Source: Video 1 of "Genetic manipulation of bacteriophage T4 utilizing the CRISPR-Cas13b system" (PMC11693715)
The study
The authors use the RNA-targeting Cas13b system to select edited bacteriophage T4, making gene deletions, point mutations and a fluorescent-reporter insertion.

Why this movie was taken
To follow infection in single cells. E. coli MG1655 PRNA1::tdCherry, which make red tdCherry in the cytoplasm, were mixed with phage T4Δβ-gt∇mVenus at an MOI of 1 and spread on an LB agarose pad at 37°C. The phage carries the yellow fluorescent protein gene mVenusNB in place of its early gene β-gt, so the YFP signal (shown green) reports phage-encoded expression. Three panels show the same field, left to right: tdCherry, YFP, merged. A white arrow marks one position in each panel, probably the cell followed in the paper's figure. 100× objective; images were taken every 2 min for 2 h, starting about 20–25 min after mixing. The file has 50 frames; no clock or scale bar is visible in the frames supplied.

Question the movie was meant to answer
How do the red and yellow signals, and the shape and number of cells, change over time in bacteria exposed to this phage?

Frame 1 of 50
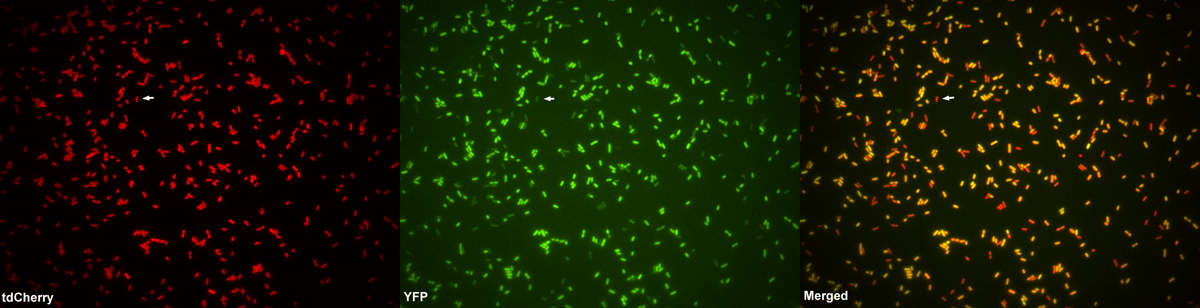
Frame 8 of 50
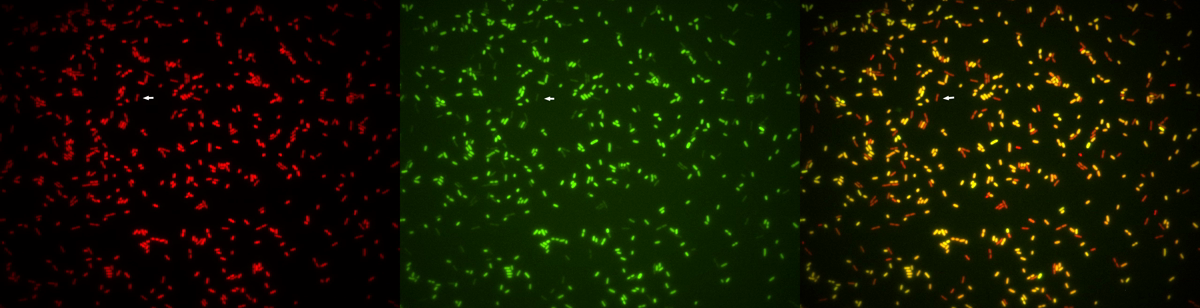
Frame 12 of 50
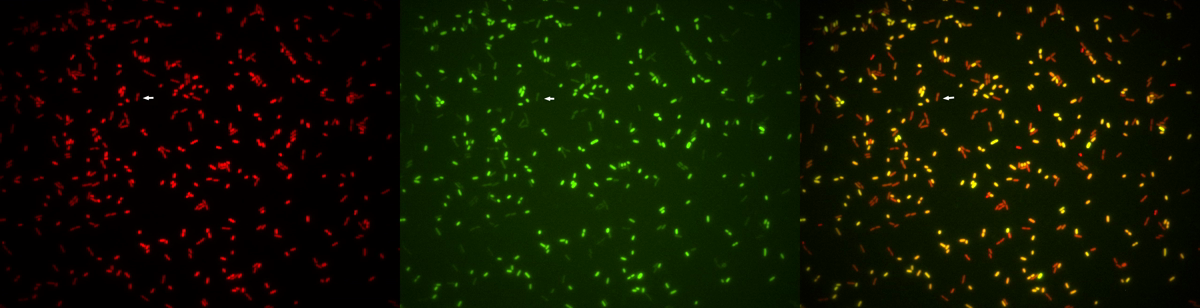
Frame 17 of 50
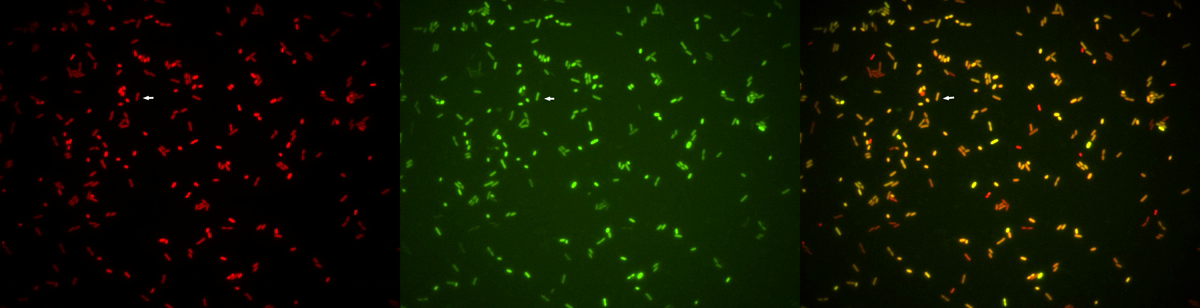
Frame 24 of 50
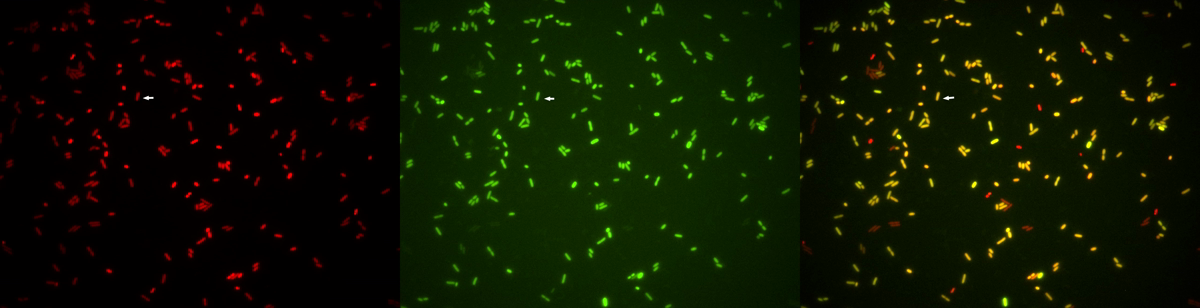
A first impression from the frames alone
Highest initial YFP:tdCherry ratio may predict failure to lyse. Seen: of the few cells that already have the highest YFP:tdCherry ratio in frame 1, at least four in the close-up seem to be present at the same places in frame 50, while most ordinary YFP-positive neighbours burst by about frame 16. A few high-ratio cells are lost, so the rule is not absolute. Note 2 said strong expression does not predict early bursting; the full movie suggests that it may predict persistence. Inference: these cells may carry more phage genomes and be lysis-inhibited, may have stalled after early-gene expression and kept accumulating the reporter, or may have low tdCherry because of a different physiological state.

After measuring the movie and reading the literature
Green-rich infected bacteria slightly likelier to stay intact
In one film, all 13 of 216 already-infected bacteria that failed to burst came from the half with more virus-made yellow relative to red, but about 88% of that half still burst and a second wave of infected cells did not clearly show the same link.

When filming starts, most bacteria already carry yellow protein made by the phage. Many burst between about frames 9 and 16, while red, uninfected cells grow and are infected later. A few yellow cells never burst. The first reader suggested that these are the cells with most yellow relative to red at the start.

The limits come first. There is one movie, and no late-gene reporter or raw data, so neither cause nor repeatability could be tested. My first two field-wide tests found no relation. The very highest ratios do not mark survivors: 14 of the top 20 cells burst by frame 16 and only 4 persisted. A second infection wave, after cleaning, leaned the same way without showing it: 10 survivors among 90 cells, 6 in the upper half, AUC 0.58, p=0.43. My earlier flat result for that wave included the arrow graphic and four older cells, and I withdraw it.

The named cells are real: at least five very green cells stay in place to frame 50. The null passes had counted uninfected red cells, and burst cells replaced by growing neighbours, as survivors. After correction, and again with a second segmentation, a link appeared. Of 216 clearly yellow cells, 13 lasted, all from the upper half of the locally normalised ratio (0, 0, 7 and 6 of 54 per quartile; AUC 0.80, p=0.0003). With a looser cut-off one survivor of 14 falls in the lowest quartile; every cut-off gives AUC 0.71-0.81, and five normalisations give 0.77-0.86. Red alone predicts nothing. A positive control worked.

Survivors were also still gaining yellow before the burst wave (x1.11 against x1.00, p=0.007). That could mean a stalled infection with an early gene left on. But yellow then levels near x1.2 while red continues to x1.3, so it is not selective for long. The simpler reading is lysis inhibition, the known T4 delay that can last hours. The authors invoke it for cells lysing only after 90 min, and Fig 3F has long traces at a range of heights. Early-bursting neighbours did not predict persistence, so the trigger is unproven, and infection age is an uncontrolled alternative.

The persistent cells are thus already in the paper (PMC11693715). What is left as new is a modest first-wave link between yellow:red ratio and persistence, seen in 13 cells. It is neither in the paper's text, Fig 3 or supplement nor in anything I found in nine searches.

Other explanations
1. Stalled infection (early gene on, late genes or holin fail). For: YFP rises x1.11 before the burst wave, others x1.00. Against: YFP levels near x1.2 from frame 17 while red goes on to x1.3, so not selective for the early gene later. About 20%.
2. Chance, or selection through hand-corrected calls and a chosen cut-off (rival to the ratio link, not to persistence). For: null first passes, only 13 survivors, weak second wave. Against: two segmentations, all cut-offs and normalisations agree. About 25% that the link is mostly this.
3. Different host state with low tdCherry. Against: tdCherry alone AUC 0.45, p=0.57. About 5%.
4. Uneven illumination or focus. Raw ratio exceeds 3 at the top-left edge, but local and global corrections keep the effect. Unlikely alone.
5. More phage genomes per cell. Not testable here.

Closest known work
PMC11693715 (opened; source, nearest): same cells and same late lysis, lysis inhibition invoked. Left as new: only that, in the first wave, survivors came from the upper half of YFP:tdCherry ratio.
PMC6832632 (opened, passages; T-even lysis inhibition review): delays lasting hours after secondary adsorption; in the passages read, no single-cell reporter predictor.
PMC3166277 (opened, passages; lambda lysis-time variation): higher late-promoter activity and faster growth give earlier, tighter lysis; cites T4 lysis time as negatively correlated with growth rate. Differs: lambda lysogens, late gene, condition averages.
PMC10703435 (opened, passages; T7, MS2, Qβ in droplets): lysis dynamics, host reporter only in the passages read.
PMC13371907 (opened, passages; T4-like cyanophage Syn9): latent-period heterogeneity, no reporter level in the passages read.
PMC7182436, PMC11413866: search hits, not opened.
Nine searches found no paper relating early T4 reporter level to failure to lyse.

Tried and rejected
Uncorrected survival calls (null) were set aside because strips showed uninfected and replaced cells among the survivors. This is a researcher choice after a null result; p values should be read with that in mind. The first second-wave test was withdrawn after strips showed the arrow graphic and four first-wave cells in it; cleaned, it is inconclusive. Not supported as predictors of persistence: tdCherry alone, nearest-neighbour spacing (AUC 0.38, n.s., though rho with lysis time -0.19, p=0.006), early-bursting neighbours. In the first pass cell width and area weakly tracked survival time (rho 0.17 and 0.15), but those calls were uncorrected. Drift and illumination rejected as sole cause. Values are 8-bit display values with clipping, so ranks and local ratios were used. Cells of about 4 x 7 px are too small to time infection by elongation stop, so infection age remains an uncontrolled confounder.

